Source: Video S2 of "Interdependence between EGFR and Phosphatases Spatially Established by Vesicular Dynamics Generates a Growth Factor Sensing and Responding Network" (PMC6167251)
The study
The authors use live imaging of MCF7 human breast cancer cells to ask how the epidermal growth factor receptor (EGFR), its movement in vesicles and tyrosine phosphatases together shape the response to EGF.

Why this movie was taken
To follow receptor and ligand during and after a short stimulus; a companion movie uses sustained EGF. Serum-starved cells expressing EGFR-mCitrine (transfected together with PTB-mCherry and cCbl-BFP, not shown here) received a 5-min pulse of 200 ng/ml fluorescent EGF-Alexa647 in a flow-through chamber, then washout under flow. Live confocal imaging, 37°C, one frame per minute; the printed clock runs from -2 to 122 min (zero is presumably the start of the pulse, not stated). Left: EGFR-mCitrine; middle: EGF-Alexa647 (both inverted grey, dark = more signal); right: overlay, EGFR magenta, EGF green, overlap whitish. Scale bar 10 µm.

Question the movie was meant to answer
Where in the cell are the receptor and its ligand before, during and after a brief EGF pulse, and how far do their distributions match over time?

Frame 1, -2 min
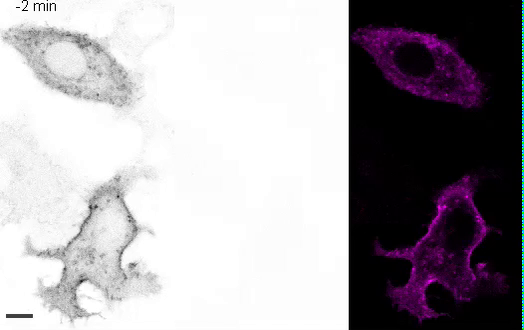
These MCF7 cells carry EGFR-mCitrine, a receptor tyrosine kinase whose extracellular part binds EGF and whose cytoplasmic tail is phosphorylated when liganded receptors pair. From other work, active receptor recruits Cbl, which ubiquitinates it; the complex is internalised, passes through early endosomes, and is either sorted toward lysosomes or returned to the surface. Unliganded receptor also cycles slowly between the surface and recycling endosomes, while tyrosine phosphatases keep its spontaneous phosphorylation low. The 5-min pulse will test where receptors go once they have bound EGF, and whether receptors that stay empty remain at, or return to, the surface, ready to sense again.

The cells are now starved and unstimulated: EGF-Alexa647 is absent, so all the receptor signal is ligand-free. In the lower cell, EGFR lines the plasma membrane and its thin protrusions, with a weaker cluster of puncta beside the nucleus, probably recycling endosomes or newly made receptor in the secretory pathway. The upper, spindle-shaped cell shows a more granular distribution across its body and a less distinct edge, perhaps because the confocal plane grazes its surface or because more receptor is inside. Both nuclei exclude the receptor. Faint neighbours probably express little EGFR-mCitrine, so the two bright cells will carry most of the readout.

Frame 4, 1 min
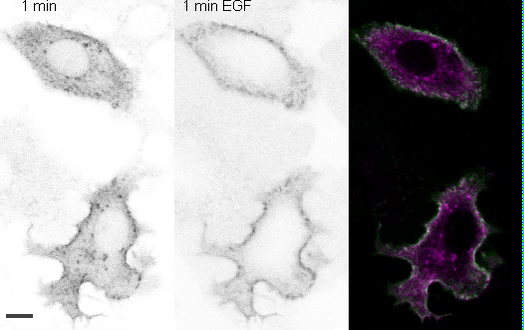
EGF has reached the cells and is binding receptors at the surface, but has not visibly entered. Between 0 and 1 min EGF-Alexa647 goes from absent to outlining both bright cells and their protrusions, while their interiors stay paler than the hazy medium, which probably contains free ligand. At 200 ng/ml, binding should be fast and involve much of the accessible receptor. Phosphorylation and Cbl recruitment have probably begun, but neither is reported here.

The ligand also separates two receptor pools. Surface EGFR overlaps EGF, whereas the puncta beside the lower cell's nucleus remain EGF-free, as expected for receptor in internal compartments. In the upper cell, EGF marks a clear rim around a receptor-rich, ligand-free body, so its granular EGFR is mostly internal; a plane grazing the surface is now less likely, except near the tips.

The lower cell's lobe was already remodelling before EGF appeared, so its reshaping cannot simply be a ligand response.

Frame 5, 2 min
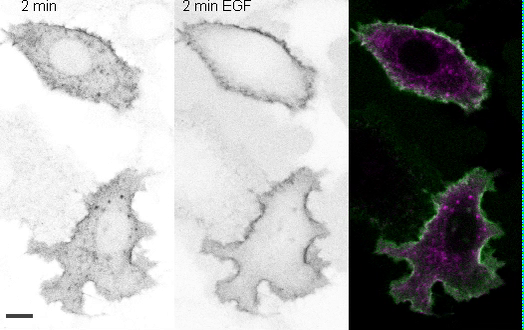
EGF is still loading onto surface receptors, and the lower cell's margin is beginning to spread. EGF-Alexa647 strengthens along both bright cells' edges, overlapping EGFR there, while the medium between cells is hazier, so free ligand is still available. A faint, speckled EGF edge on a weakly expressing neighbour suggests it binds some ligand too.

The lower cell's thin side process becomes a broad flap, and jagged, ligand-bearing sheets extend from its upper tip and opposite flank. EGFR signalling through PI3K and Rac drives such actin-rich lamellipodia within minutes in other cells, so this is probably an early response, although the earlier remodelling and a possible focus shift toward the flatter base leave it uncertain.

Internalisation is not yet convincing: the bright EGFR puncta around the nucleus lack EGF, so they are not newly endocytosed complexes. A few faint EGF spots over the nucleus may be ligand on the overlying membrane.

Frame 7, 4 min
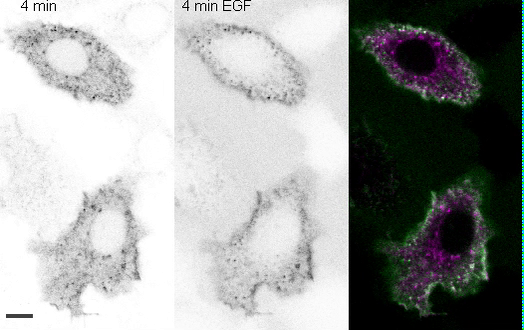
Ligand-bound EGFR is starting to enter the cells. At 2 min EGF formed a nearly continuous rim; by 4 min, after a ruffled, patchy stage, it is breaking into discrete puncta at and just inside both bright cells' edges. Many also contain EGFR, as expected if receptor and ligand are taken up together into early endosomes, probably by clathrin-mediated endocytosis with other routes contributing at this high dose. Some puncta could still be coated pits or surface folds.

The lower cell also ruffles: curved, EGF-bearing folds appear, then a small ring lies inside its margin, perhaps a macropinosome. EGFR beside the nucleus remains EGF-free, so incoming complexes have not reached that pool. EGF in the medium shows that the pulse continues.

The focal plane has probably risen, blurring the flat sheets, so their apparent retraction is unreliable. The earlier spots over the nucleus, now gone, more likely lay on the membrane beneath it.

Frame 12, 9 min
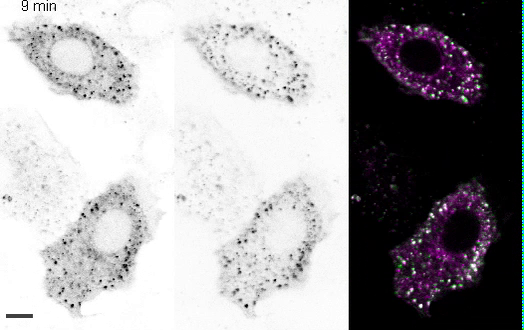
The pulse has ended and the cells are moving ligand-bound EGFR from the surface into endosomes, though surface clearance is only partly done. Free EGF still hazes the medium at 6 min, falls sharply at 7 and is essentially gone by 8, so new binding should now be minimal. Over the same minutes the EGF rim fades: relative to receptor, edge EGF at 9 min is about half what it was at 1–2 min. EGF puncta meanwhile grow brighter and spread from the edge deeper into the cytoplasm. Most contain EGFR too, so the complex largely stays together; probably small carriers are fusing into early endosomes. Slight mismatches may be vesicles moving between channel exposures. The weakly expressing neighbour also gains EGF puncta.

A second EGFR pool, diffuse and beside the nucleus, remains largely EGF-free, so much receptor escaped ligand.

The lower cell raises an EGF-bearing ruffle on one flank at 6–7 min, which is gone by 8, and fills its lower notch, fitting transient actin remodelling.

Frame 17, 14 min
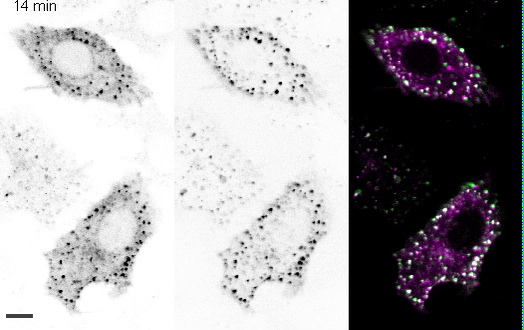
The cells are consolidating their internalised EGF into fewer, larger endosomes. From 9 to 14 min the crowded fine EGF puncta give way to sparser, stronger, rounder ones, with no free ligand left to supply them. Probably early endosomes are fusing homotypically, which in other cells depends on Rab5 and EEA1. Most still carry EGFR, so receptor and ligand have not visibly parted. They remain mostly toward the cell margins, so large-scale transport to the perinuclear region has barely begun. The neighbour's sudden gain in EGF at 14 min is more likely focus than new uptake.

The EGFR-rich, EGF-poor haze beside the lower cell's nucleus persists. Thin processes on the upper cell, appearing and changing from 10 min, also carry EGFR with little or no EGF, suggesting that some unliganded receptor remains at, or has returned to, the surface.

The lower cell raises a ruffle from 10 min that still bears faint EGF, while the adjacent margin retracts into a deep notch, so edge remodelling outlasts the pulse.

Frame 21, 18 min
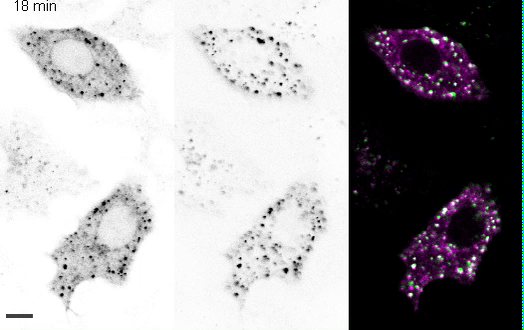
The cells keep most of their ligand-loaded endosomes peripheral, and inward transport is at most starting. In the lower cell, the EGF puncta between the notch and the nucleus go from faint at 14 min to distinct by 16–18, and some now lie next to the EGFR-rich perinuclear haze. The upper cell shows no net inward shift: the share of its EGF close to the nucleus is no higher than at 12–14 min. The local change could be the first dynein-driven movement along microtubules plus continued fusion, but a focus shift at 18 min, when the flat neighbour loses many of its puncta, could produce it too.

Most EGF puncta still contain EGFR, so sorting has not visibly separated the two. The haze itself stays largely EGF-free, and no EGF rim re-forms at the surface, so ligand recycling is not evident.

The lower cell's ruffle beside the notch fades by 17 min, while its lower lobe narrows into a tail ending in thin, EGFR-bearing fibres, probably retraction fibres left as the edge withdraws.

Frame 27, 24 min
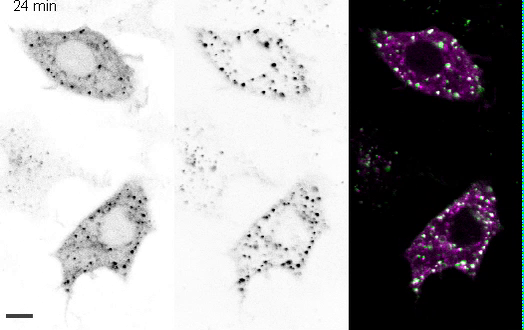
The upper cell's endosomes now lose receptor signal relative to ligand, while both cells keep their EGF in discrete, mostly peripheral puncta. EGF puncta remain strong from 18 to 24 min, but the upper cell's EGFR puncta become fewer and less prominent against its diffuse pool; its average EGFR:EGF signal per punctum drops by about a quarter over these minutes. The lower cell's hardly changes. Most puncta still overlap, so some receptor may be leaving endosomes or losing fluorescence; focus could contribute. In the lower cell's lobe, the puncta between notch and nucleus look finer and weaker, with bright ones lining the notch, so inward transport remains slight.

The upper cell extends new thin processes, clearest at 23–24 min, bearing EGFR but little EGF. This again suggests largely ligand-free surface receptor, without showing whether it stayed or was recycled. The lower cell's flank straightens and its tail narrows further, trailing a thin EGFR-bearing fibre, so edge withdrawal continues after washout.

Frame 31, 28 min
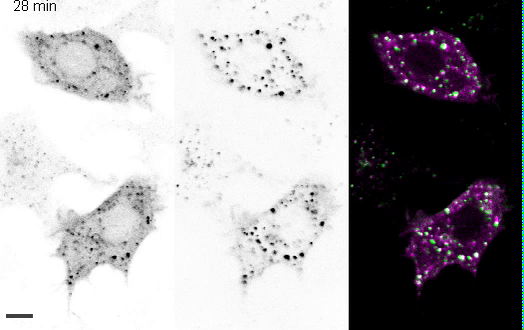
The cells continue to merge EGF-loaded endosomes into larger ones, and the lower cell starts a new protrusion 20 min after washout. In the upper cell, neighbouring EGF puncta beside the nucleus look elongated at 25 min and become one large, round body by 26, which persists: probably endosome fusion, though close clustering cannot be excluded. That body still contains EGFR but is richer in EGF signal. The lower cell's EGF puncta now also lose receptor signal relative to ligand, catching up with the upper cell. In its lobe, stronger puncta sit between margin and nucleus, so inward movement may be beginning, slowly and unevenly.

At the cell edges, EGF relative to receptor has sunk to about a third of its value at 1–2 min, so clearance of bound ligand from the surface took some 20 min after washout.

The lower cell's flank, straight until 26 min, pushes out a ragged sheet at 27 that enlarges by 28. It carries EGFR with only faint EGF, so mostly ligand-free receptor reaches the new membrane. Endosomal EGFR signalling could sustain such actin remodelling, but the pre-stimulus activity means it may be spontaneous. The upper cell's thin processes keep changing too.

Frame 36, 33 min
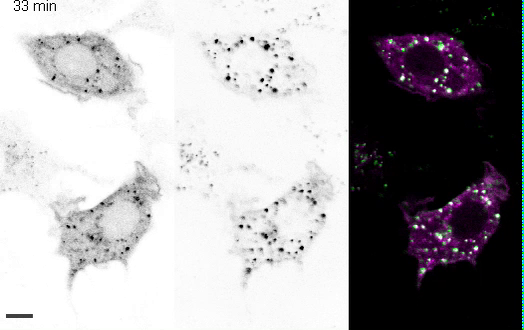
The cells are now bringing some EGF-loaded endosomes to the perinuclear region. In the lower cell, a small ring bearing EGFR and EGF, already discernible beside the nucleus at 24–26 min, is distinct from 28 to 31, perhaps an enlarged endosome; by 32–33 a dense EGF cluster occupies that spot, where the receptor haze lay. This probably reflects dynein-driven gathering near the microtubule-organising centre, though many endosomes stay peripheral. In the upper cell, fewer, stronger EGF puncta now lie closer around the nucleus. Most still carry EGFR, so the complex has not fully separated.

The upper cell's large EGF body changes outline and strength between 29 and 33 min, so it may be tethered endosomes rather than the single fused one I favoured.

The lower cell raises a second ruffle at its upper tip from 30 min, curled by 33, while its flank sheet folds into narrow projections. The upper cell also forms new marginal folds. All carry EGFR with only faint EGF, so mostly ligand-free receptor remains at, or is returning to, the surface.

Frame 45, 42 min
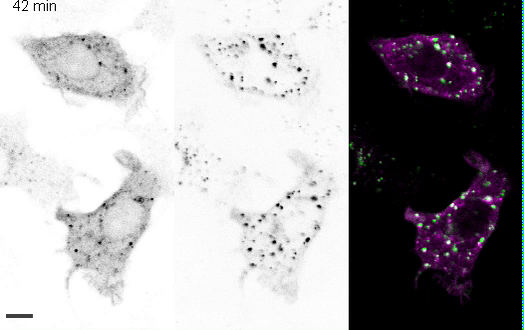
The upper cell now carries much of its EGF close to the nucleus, and in both cells the receptor signal on EGF endosomes has fallen to roughly half of what it was at 9–11 min. The upper cell's mean EGF distance from the nucleus shortens from about 8 µm soon after washout to under 6 µm, probably by dynein-driven transport. In the lower cell the dense cluster loosens into separate puncta, several still near the nucleus, so the gathering persists even where the cluster does not. By 42 min EGF puncta in the upper cell have less matching EGFR, and ligand-dominated endosomes appear in both cells, probably through receptor sorting, degradation or acid quenching of mCitrine, which pH-resistant Alexa647 would largely escape. Many endosomes still contain both, and focus varies.

Below the lower cell's ruffling upper tip, one or two touching rings bearing EGFR and EGF appear at 35–36 min. They move to the edge of the nucleus and become a compact body rich in both by 41–42, probably a macropinosome or enlarged endosome that meets pulse-loaded endosomes and shrinks.

The lower cell extends a ragged sheet beside its tail from 36 min, which broadens by 42 as the tail thins and loses most EGF puncta. Its upper ruffle becomes a rounded lobe. These protrusions carry EGFR with faint EGF, so mostly ligand-free receptor still populates the surface.

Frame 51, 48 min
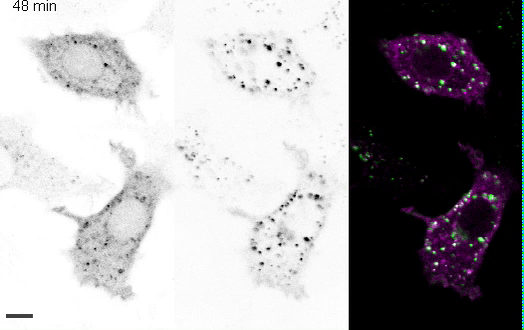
The cells keep most of their EGF in endosomes, and the divergence between receptor and ligand is levelling off: the average EGFR:EGF signal of their EGF puncta no longer falls between 42 and 48 min. In the upper cell, EGF puncta stay strong as much of the EGFR appears diffuse with few distinct spots. In the lower cell, a faint, ligand-dominated haze recurs beside the nucleus from 43 min, where early in the movie the haze was EGFR-rich and EGF-free. It may be small or out-of-focus late endosomes or lysosomes whose receptor is degraded or acid-quenched. Many other puncta still contain both, including the compact body at the nucleus's upper edge, so sorting is uneven.

The lower cell's EGF puncta line up between the nucleus and the notch by 45–48 min, probably confined to the thin cytoplasm there.

The same cell collapses its upper lobe into a loop, then a folded, thin ribbon. Its blunt corner stretches into a slender process as the neighbouring margin withdraws, suggesting an adhesion left behind. These membranes carry EGFR but little EGF, consistent with a persistent, mostly ligand-free surface pool.

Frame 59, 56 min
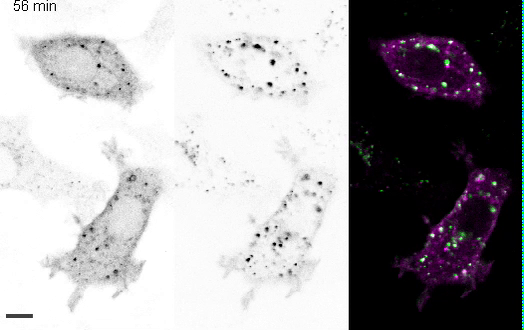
The lower cell is remodelling its surface strongly while both cells keep EGF in endosomes, almost 50 min after washout. From 49 min its base throws out ragged, constantly reshaping sheets, which by 56 min have become several separate projections. Its slender side process shortens to a stub by 55–56 min, so the adhesion I proposed has probably released. The new protrusions carry EGFR with faint EGF, at the same low ratio as since about 28 min, either residual or slightly recycled ligand, so a mostly ligand-free surface pool persists.

Inside the lower cell, the row of EGF puncta along the notch thins, and more strong puncta gather beside the nucleus, around a ligand-dominated haze that remains despite flickering. This fits slow, uneven delivery toward late endosomes. An EGFR-bearing ring with EGF persists in its upper lobe from 52 min, probably an enlarged endosome or macropinosome.

The upper cell has EGF bodies beside the nucleus that look larger, some poor in EGFR, at 56 min, but neighbours and many peripheral puncta still contain both, and on average receptor loss has not advanced.

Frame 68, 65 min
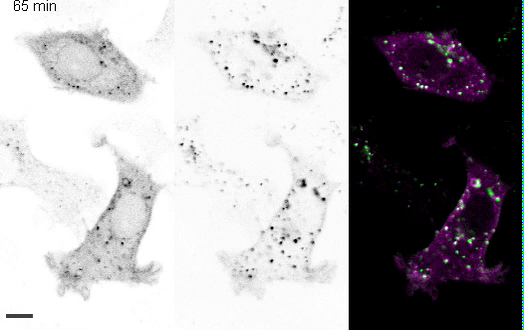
The upper cell is now gathering part of its EGF cargo on one side of the nucleus. Its large, separate EGF bodies close up into a cluster by 60 min, joined by 65 by an irregular, ligand-dominated haze, while smaller puncta, many still with EGFR, stay peripheral. This is probably motor-driven clustering of maturing late endosomes near the microtubule-organising centre, though focus shifts alter the smaller spots. The lower cell's ligand-dominated perinuclear haze recurs, while dual-signal puncta elsewhere show that receptor loss is uneven and, on average, no longer progressing. Its upper-lobe ring, EGFR-bearing with strong EGF alongside or within it, has now lasted at least 13 min, supporting a stable enlarged endosome or a tight cluster.

The lower cell withdraws its long basal projections by 59–60 min, then builds broad ruffles at both basal corners as the flank between corner and nucleus turns concave. Its upper lobe tapers toward a thin stalk with a blunt end, perhaps tension between remaining adhesions. These membranes carry EGFR with faint EGF, so the mostly ligand-free surface pool persists about an hour after stimulation.

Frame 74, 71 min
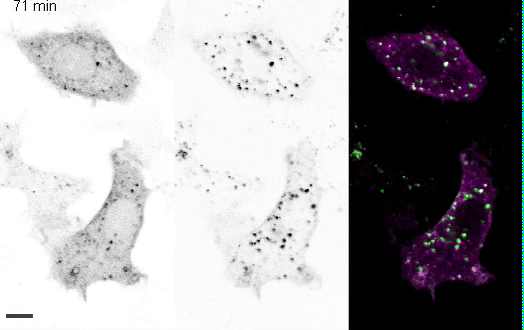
The lower cell now replaces its withdrawn upper process with a new protrusion and probably takes up membrane by macropinocytosis at its ruffling base. The stalk thins to a spike by 67 min and is largely gone by 68; the lobe beneath then advances as a broad, ragged sheet at 70–71, as expected when an adhesion releases and actin-driven extension resumes. The basal ruffles shrink, and an EGFR-bearing ring 2–3 µm across lies inside one corner from 66 min, with a second at the other by 71. The first carries EGF and EGFR in about the same low ratio as the cell edge, so it probably formed from the mostly ligand-free surface rather than from the original pulse cargo.

The ring in the upper lobe drifts toward the nucleus and fades by 70–71 min, leaving a row of EGF puncta beside the nucleus, so it was less stable than I proposed. Many puncta in this cell are ligand-dominated, others still dual.

The upper cell's EGF cluster loosens into separate puncta with little haze, so that gathering was transient too. One strong body there still carries both signals, showing that receptor loss remains uneven.

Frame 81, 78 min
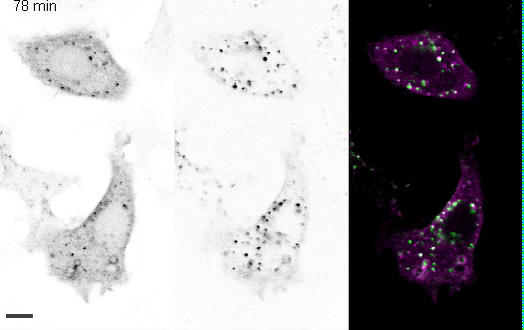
The lower cell again fails to keep its upper protrusion, while the vesicles formed at its ruffling base persist. The sheet stays broad until 73 min, narrows from 74, and by 77–78 is a hooked, then looped remnant, a second cycle of extension and collapse that suggests weak adhesion. At the base, the corner ruffle rounds up and withdraws by 76, then short spikes emerge at 77–78.

The EGFR-bearing rings at both basal corners have lasted at least 7 min, and those on the withdrawing side now lie inside the body. This supports macropinosomes over surface folds. By 78 min strong EGF puncta touch the ring on the opposite side, so pulse-loaded endosomes may be docking with it, though chance proximity is possible.

EGF otherwise stays along the notch and beside the nucleus, where the ligand-dominated haze flickers in and out. Many peripheral puncta, and the upper cell's strongest body, still contain EGFR, so divergence has not clearly advanced. The surface remains EGFR-positive but EGF-poor, its faint ligand signal no longer declining.

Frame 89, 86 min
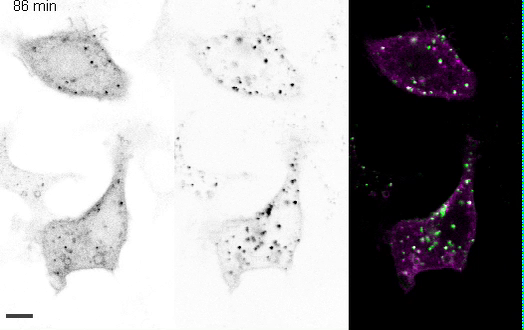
The lower cell is shifting from ruffling to contraction at its base, and some EGF-loaded endosomes are moving outward rather than collecting only near the nucleus. Its basal spikes withdraw by 81–82 min, then the margin bends into a smooth concave arc between two corners, one drawn into a tail. This is probably actomyosin tension between remaining adhesions. A small ruffle beside the notch also subsides by 85.

From 83 min, EGF puncta line the narrowing upper stalk, where few were seen at 78, suggesting bidirectional microtubule transport, although thinning may also concentrate them. Others appear over the nucleus, probably in cytoplasm above or below it, while a dense cluster forms along the notch by 86. In the upper cell, too, a smaller share of EGF now lies close to the nucleus.

The basal EGFR rings persist without visibly filling with EGF, so the docking I suggested at 78 min has not led to obvious cargo transfer. Similar EGFR-bearing, EGF-poor rings are present in the weakly expressing neighbour throughout this interval, so such vesicles are not peculiar to the bright cell.

The upper cell extends thin EGFR-bearing, EGF-poor processes at 85–86, again consistent with a mostly unliganded surface pool.

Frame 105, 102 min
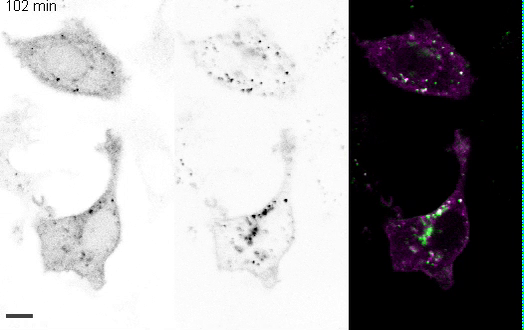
The lower cell now concentrates much of its remaining EGF beside the nucleus, more compactly than before. Puncta scattered through its body and stalk at 86 min draw into a band between nucleus and notch by 91–94, then a dense, ligand-dominated cluster from 97 to 102, while the stalk loses nearly all of them. The outward movement I noted was therefore temporary. This probably reflects net dynein-driven transport of late endosomes, with receptor degraded or acid-quenched. The large bodies at 97 min resolve into smaller puncta afterward, so fusion is uncertain, and focus may contribute.

The lower cell's basal vesicles look less hollow and carry EGF with EGFR by 97–99 min, so limited cargo transfer, or shrinkage, is now plausible.

In the upper cell, EGF is least concentrated around the nucleus at about 87–96 min, then draws closer again by 102; its ligand-dominated haze comes and goes, and many peripheral puncta still carry both.

The lower cell's stalk sprouts a ruffled tip by 93 min and thins again. Its base raises a fan-shaped ruffle at one corner at 91–93, then new ruffles along the arch from 97. All remain EGFR-positive with faint EGF.

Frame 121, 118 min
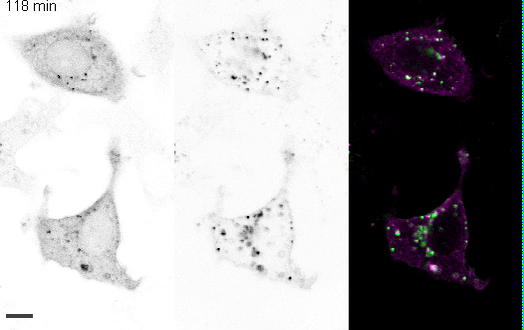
The lower cell forms new vesicles at its ruffling base, and one appears to merge with pulse-loaded endosomes. An EGFR-bearing ring, probably a macropinosome, appears there by 104 min, has an EGF spot at its rim by 107, and is then joined by a second, fainter ring. By 113 EGF puncta form a chain reaching the first, which becomes an irregular cluster, then a compact body rich in both signals by 118. This is the best support so far for cargo transfer with shrinkage, though tight docking is possible; a ring nearer the tail stays hollow, with only about as much EGF relative to receptor as the cell edge.

The lower cell's perinuclear EGF cluster at 102 min was not a lasting endpoint: it loosens into separate, rounder puncta, some reaching the far corner of the cell and the stalk tip, fitting bidirectional transport. The upper cell does the opposite, gathering more of its EGF close to the nucleus by 103–118. Many puncta are ligand-dominated in both cells, yet some still carry EGFR.

The lower cell draws its basal ruffle into a tail, and its stalk thins. Both remain EGFR-positive with faint EGF, so the mostly ligand-free surface pool persists nearly two hours after the pulse.

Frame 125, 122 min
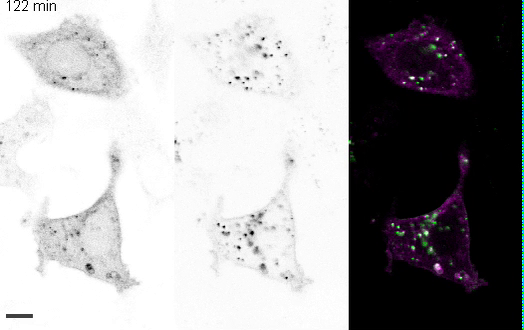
The lower cell keeps its pulse-loaded endosomes and ruffle-derived vesicles in close contact, but their merger now looks less complete. The EGFR- and EGF-rich basal body shows several pale lumens by 120 min and a hollow ring attached to it at 122, so I overstated compaction at 118; tight docking or partial fusion fits better. Nearer the tail, two EGFR rings lie side by side by 120–121, with an EGF spot against them at 122, again suggesting contact without demonstrating transfer.

Elsewhere in this cell, EGF puncta remain separate between nucleus and margin, some ligand-dominated and others still carrying EGFR. The upper cell holds its EGF closer to the nucleus than at any earlier stage, about 5 µm away on average. The far basal corner of the lower cell extends a small sheet at 120–121 that thins to a projection by 122, while the upper cell keeps ruffling. These membranes remain EGFR-positive with little EGF. Two hours on, the ligand is mostly endosomal, while surface receptor carries about a third of the EGF it bore, per receptor, at 1–2 min. Much of it is thus probably unliganded and able to sense EGF again; this movie cannot distinguish receptor that stayed from receptor recycled or newly delivered.

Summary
EGFR binds EGF at the surface, and liganded complexes are internalised into endosomes while largely unliganded receptor remains at the surface. Before stimulation, both bright cells carried ligand-free EGFR at the surface and inside, in different proportions. EGF coated their surfaces by 1 min and entered as puncta, mostly with EGFR, from about 4 min. Free ligand was essentially gone by 8 min, but surface EGF cleared more slowly: relative to receptor it was about half its 1–2 min value at 9 min and about a third by 28, then stayed there to 122. Endosomes became fewer and larger by 14–28 min, probably by fusion. Their EGFR signal relative to EGF fell early, to roughly half its 9–11 min value by 34–42 min, then levelled off, probably through receptor sorting, degradation or acid quenching of mCitrine. In the upper cell EGF moved inward, from about 8 to under 6 µm from the nucleus by 34–42 min, relaxed partly at 87–96 and drew in again by 122. Individual perinuclear clusters formed and loosened in both cells. The lower cell kept remodelling its edge; EGFR-bearing rings, probably macropinosomes or enlarged endosomes, appeared in its upper lobe at 35–42 and 52–70 min and at its ruffling base from 66 min.

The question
The movie answers this partly. Location is clear: receptor is at the surface and inside without ligand at -2 min, EGF joins it only at the surface at 1–2 min, and both share endosomes by 9–14 min. Their distributions then match less: by about 40 min many puncta are ligand-dominated, while diffuse and marginal EGFR has little EGF; after that the endosomal mismatch does not grow. Some puncta still carry both at 122 min, so separation is incomplete. The pattern fits earlier work in which liganded, ubiquitinated EGFR traffics toward perinuclear late endosomes while unliganded EGFR recycles [PMC4716840], but this movie cannot tell whether surface EGFR stayed, recycled or was newly made, nor whether weaker endosomal mCitrine means receptor loss. Endosomal receptor signal also falls relative to EGF in the sustained-EGF companion, so that decline is not peculiar to the pulse. Phosphorylation is not reported, and only two bright cells in one plane support this.

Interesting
1. The lower cell's ruffle-derived vesicles touch EGF-loaded endosomes. A basal ring followed from 66 min starts with the same low EGF:EGFR ratio as the cell edge, and a later one became EGF-rich by 118 min, though lumens were visible again by 120. Largely unliganded receptor may thus enter by macropinocytosis and meet older cargo. Confidence is moderate for macropinosomes, low for fusion. Test with fluorescent dextran, a Na+/H+ exchange inhibitor such as EIPA, and fast volumetric imaging.

2. Endosomes in one cell diverge unevenly: ligand-dominated and dual-signal puncta coexist to 122 min although the average stops changing after about 40. Individual endosomes may mature or sort receptor at different rates. I am fairly confident of the pattern, not its cause. Test with a pH-insensitive EGFR tag, Rab5, Rab7 and Rab11 markers, and a lysosomal inhibitor.

3. Faint EGF persists on the cell edge and protrusions at a steady ratio to EGFR from about 28 to 122 min, without free ligand. The blank EGF channel at -2 min argues against mCitrine bleed-through, so a little ligand may remain bound or recycle. Confidence is moderate for the plateau, low for its cause. Test by acid-stripping surface EGF after uptake and watching whether it returns, with and without Rab11 disruption.

